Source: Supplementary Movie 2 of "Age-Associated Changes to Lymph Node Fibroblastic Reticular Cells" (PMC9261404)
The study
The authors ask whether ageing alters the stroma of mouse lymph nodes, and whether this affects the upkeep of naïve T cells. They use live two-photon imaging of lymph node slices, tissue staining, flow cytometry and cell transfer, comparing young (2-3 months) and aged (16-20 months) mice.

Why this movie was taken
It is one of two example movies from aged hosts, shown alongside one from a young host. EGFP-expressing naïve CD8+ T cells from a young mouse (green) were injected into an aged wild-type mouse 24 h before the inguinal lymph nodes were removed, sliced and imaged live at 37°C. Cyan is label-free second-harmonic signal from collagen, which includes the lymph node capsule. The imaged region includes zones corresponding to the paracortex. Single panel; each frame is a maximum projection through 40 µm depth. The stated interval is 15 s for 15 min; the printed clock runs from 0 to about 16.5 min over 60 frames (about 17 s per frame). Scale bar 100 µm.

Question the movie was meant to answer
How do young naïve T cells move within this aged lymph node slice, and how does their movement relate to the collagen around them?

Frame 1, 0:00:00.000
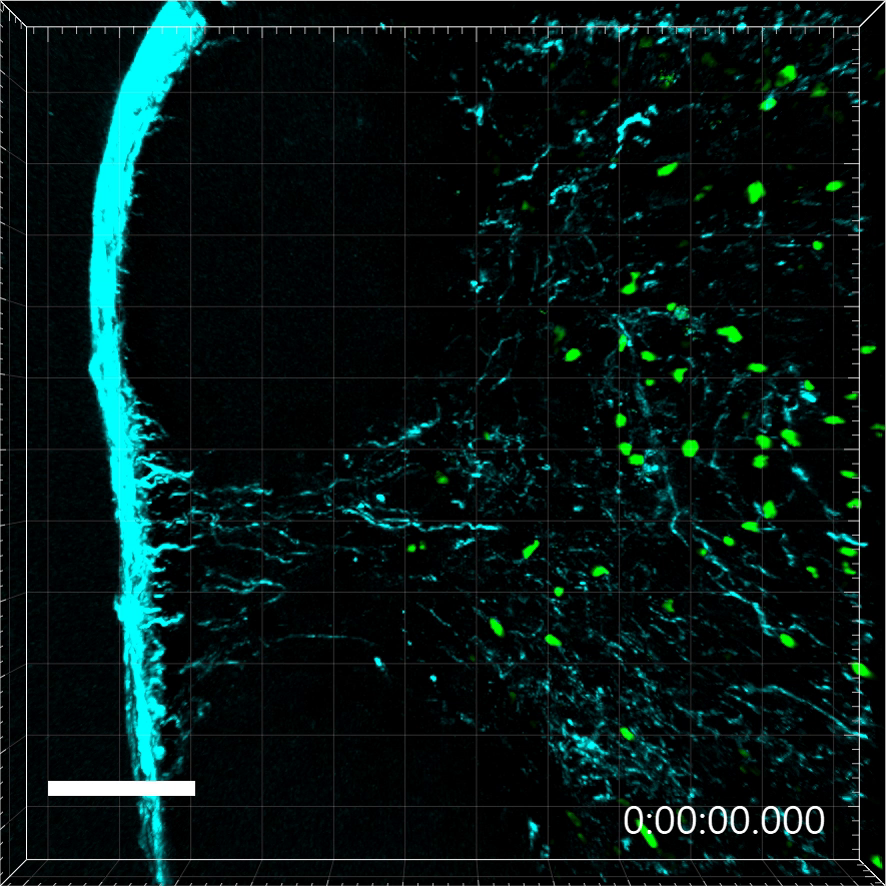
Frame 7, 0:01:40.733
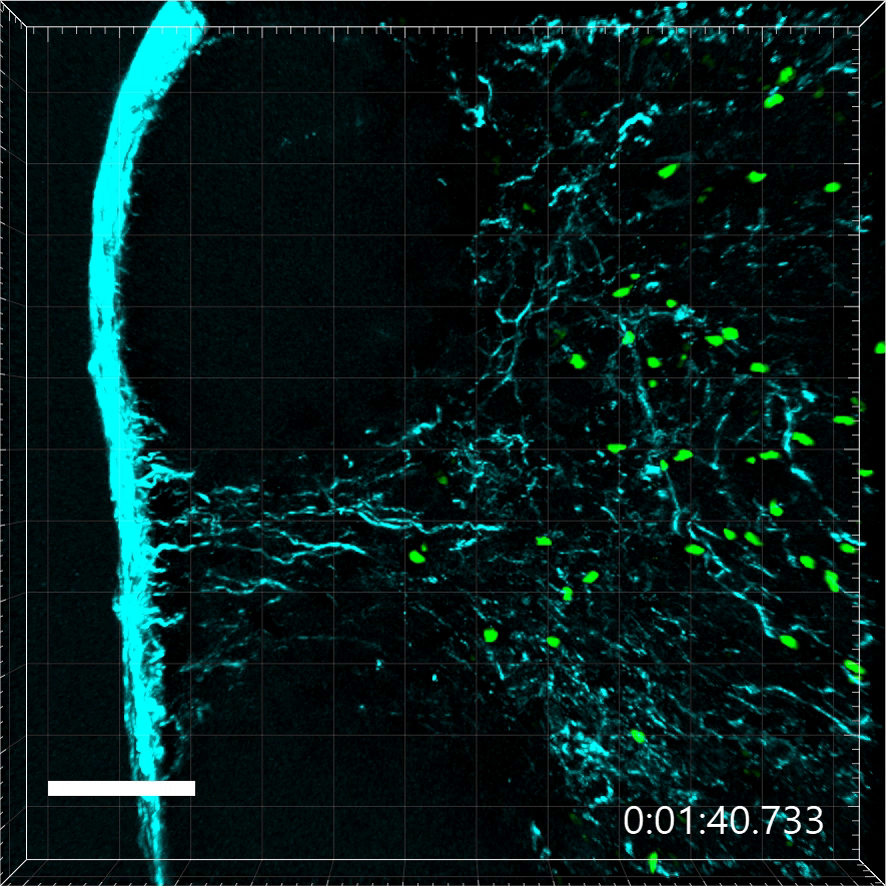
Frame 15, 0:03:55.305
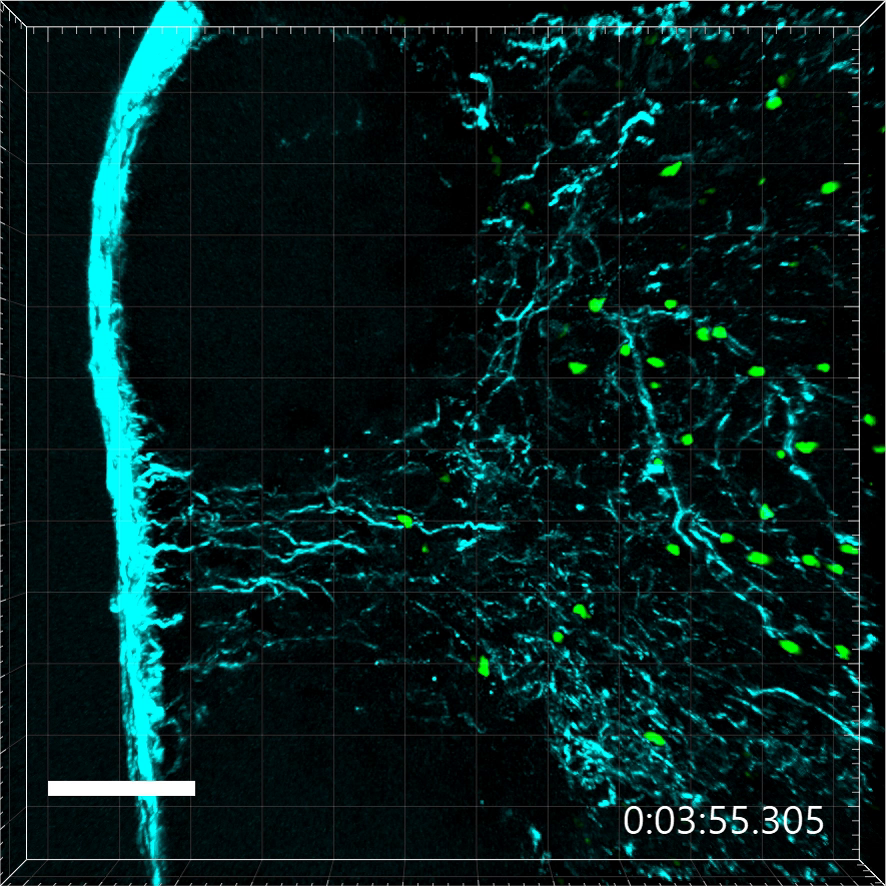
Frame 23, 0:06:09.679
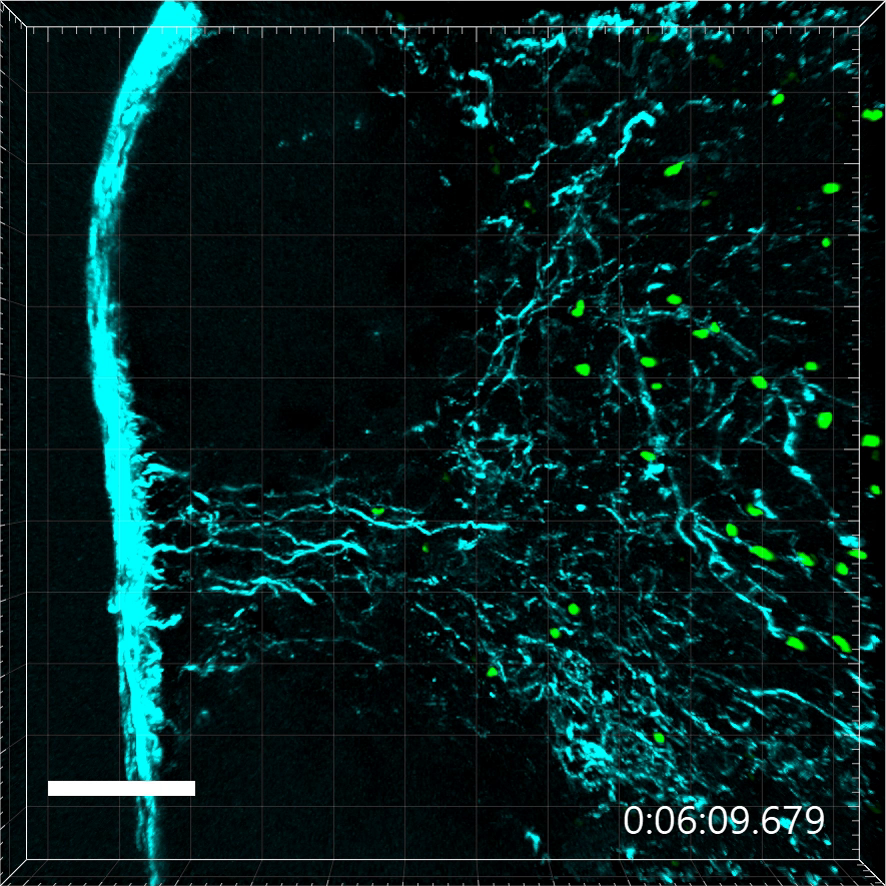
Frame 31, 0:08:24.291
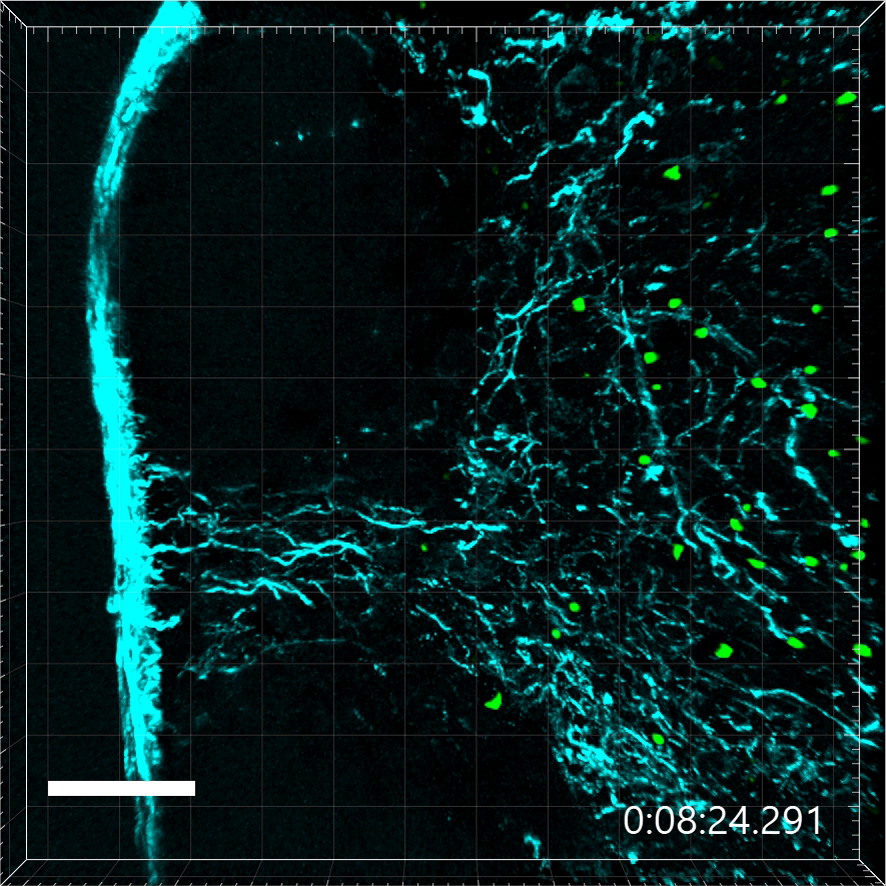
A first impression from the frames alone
A T cell parked for about 10 min restarts and becomes the best sustained walker, so long arrest can be reversible. Seen: a cell occupies nearly the same place beside the probable vessel in every sampled frame from the start to about frame 41. It then elongates and moves steadily away across collagen-sparse tissue, roughly 30 µm in 3 min, before dwindling at about frame 58. The notes describe the late walk but not the long parking before it. Inference: if this is one cell, it was alive and motile-competent throughout. Slicing damage or permanent trapping would not explain its arrest, and the slow typical speed here may partly reflect long, releasable pauses. Perivascular FRC or dendritic-cell contact is a possible holding site; recent entry through a vessel wall is another. Known: naïve T cells in young nodes usually pause for much shorter times.

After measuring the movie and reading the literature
A T cell parked in a ring restarts
In a slice of a scarred old mouse lymph node, one transferred young T cell stayed almost still for about 11 minutes inside the outline of a small collagen ring and then crawled away at normal speed, so this one cell's stillness was neither death nor permanent trapping.

A naive T cell that sits still in a scarred, aged lymph node could be dying, stuck or waiting. One cell in this movie was waiting. It was followed in every frame from 1 to 58. Measured against the nearby collagen, it stayed within 3.3 µm of one point for 11 min while changing shape, then left at about frame 42-45 and covered 39 µm in 3.9 min. Its 10.5 µm/min is close to the paper's aged mean of 11.4. No other bright cell came near and nothing stayed behind, so an exchange of cells is very unlikely. At the end it fades out of the imaged depth, as do many cells in this movie.

What cannot be tested comes next. There is no vessel label and no depth in the file. The cell sits inside the outline of a ring about 35 µm across, not beside it, and leaves through a faint part of that outline. Its projected area shrinks as it nears the edge, which could be squeezing, turning or a change of depth. Faint parts make up about a third of the ring, so the exit place proves little. A vessel wall or lumen is possible; an ordinary pause above or below the ring is at least as likely.

The broader reading, that slow speed here partly reflects releasable pauses, is not borne out by counting. With drift corrected, nine objects are parked from the start. One, this cell, restarts fast; one creeps slowly away; seven stay put for as long as they are seen, three of them in tracks that end early. 'Best walker' is true by a small margin, 32.3 against 29.0 µm. The population slows during the movie, though loss of fast cells adds to that.

Shorter stays of about 6 min followed by departure are clear for two cells in the less fibrotic aged slice, neither in a ring. The behaviour therefore needs neither heavy fibrosis nor a ring. The young slice shows no restart among its four parked objects, all near the capsule. With one slice per condition, no age comparison is possible.

The source paper plots the late walk in Figure 1B but reports only per-cell means. Pauses of many minutes in resting CD8 T cells are published, as are stays of about 20 min at venules followed by walking. What is left is one clear view of the switch. The raw z-stack with a vessel label would settle the site.

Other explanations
1) Two-cell swap: about 3%. Against: continuity, steps under 5 µm, empty site.
2) Movement in depth during part of the arrest: about 15%. For: z is hidden. Against: RMS radius 1.7 µm, area 166-226 px; steady one-way crawling at 5 µm/min would leave a 40 µm stack.
3) Tissue drift mimicking the walk: about 1%. Ring moves about 8 px, cell about 58 px.
4) Gradual warming of a slice kept on ice: under 10%. Median net speed falls from 1.97 to 0.7-1.0 µm/min. Caveat: fast cells leave, which also lowers this median.
5) Ordinary pause above or below the ring, perhaps at a dendritic or reticular cell: about 50%; not separable from a vessel site here.
6) Cell in a cut, flowless lumen: about 10% (part of the vessel reading).

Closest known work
PMC4334969 (passages read), nearest: CD8+ T cells in uninflamed nodes include an essentially paused group that stays paused for many minutes. Same: long antigen-free pauses. Left as new: one cell seen switching from such a pause to a run, in an aged fibrotic slice; there, pauses and runs are 'not well-mixed'.
PMC9715433 (passages read): T cells dwell 21 ± 18 min in the channel around high endothelial venules, exit at hot spots, then move at 8.9 µm/min. Differs: those cells crawled at 5.3 µm/min with labelled vessels; here the cell sat still and no vessel is labelled.
PMC5747518 (passages read): spontaneous reversible T cell pauses with calcium signals of 30 s or longer; no 11 min pause in the passages.
PMC4512688 (passages read): T cells from old donors enter and move less well in infected mice; there the donor cell is aged.
PMC8024898 (opening passages only): background.
PMC9261404: source paper.

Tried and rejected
Plain blue-channel registration: pinned by the printed grid; blue minus red used instead. Strict parking test without drift correction: repeated with local correction for the main movie; still 9 objects, but (848,551) replaces (552,640). Loose 8 µm test: counted merged neighbours; its young-movie restart at (215,270) is passing cells. (505,212) and (313,316) in movie 3: crowded, not counted. My earlier counting of (728,541) and (467,679) as restarts: on viewing they creep slowly. Warming as trigger: not supported. Collagen gap as cause of exit: not claimed. Searches found nothing closer, in open papers only.

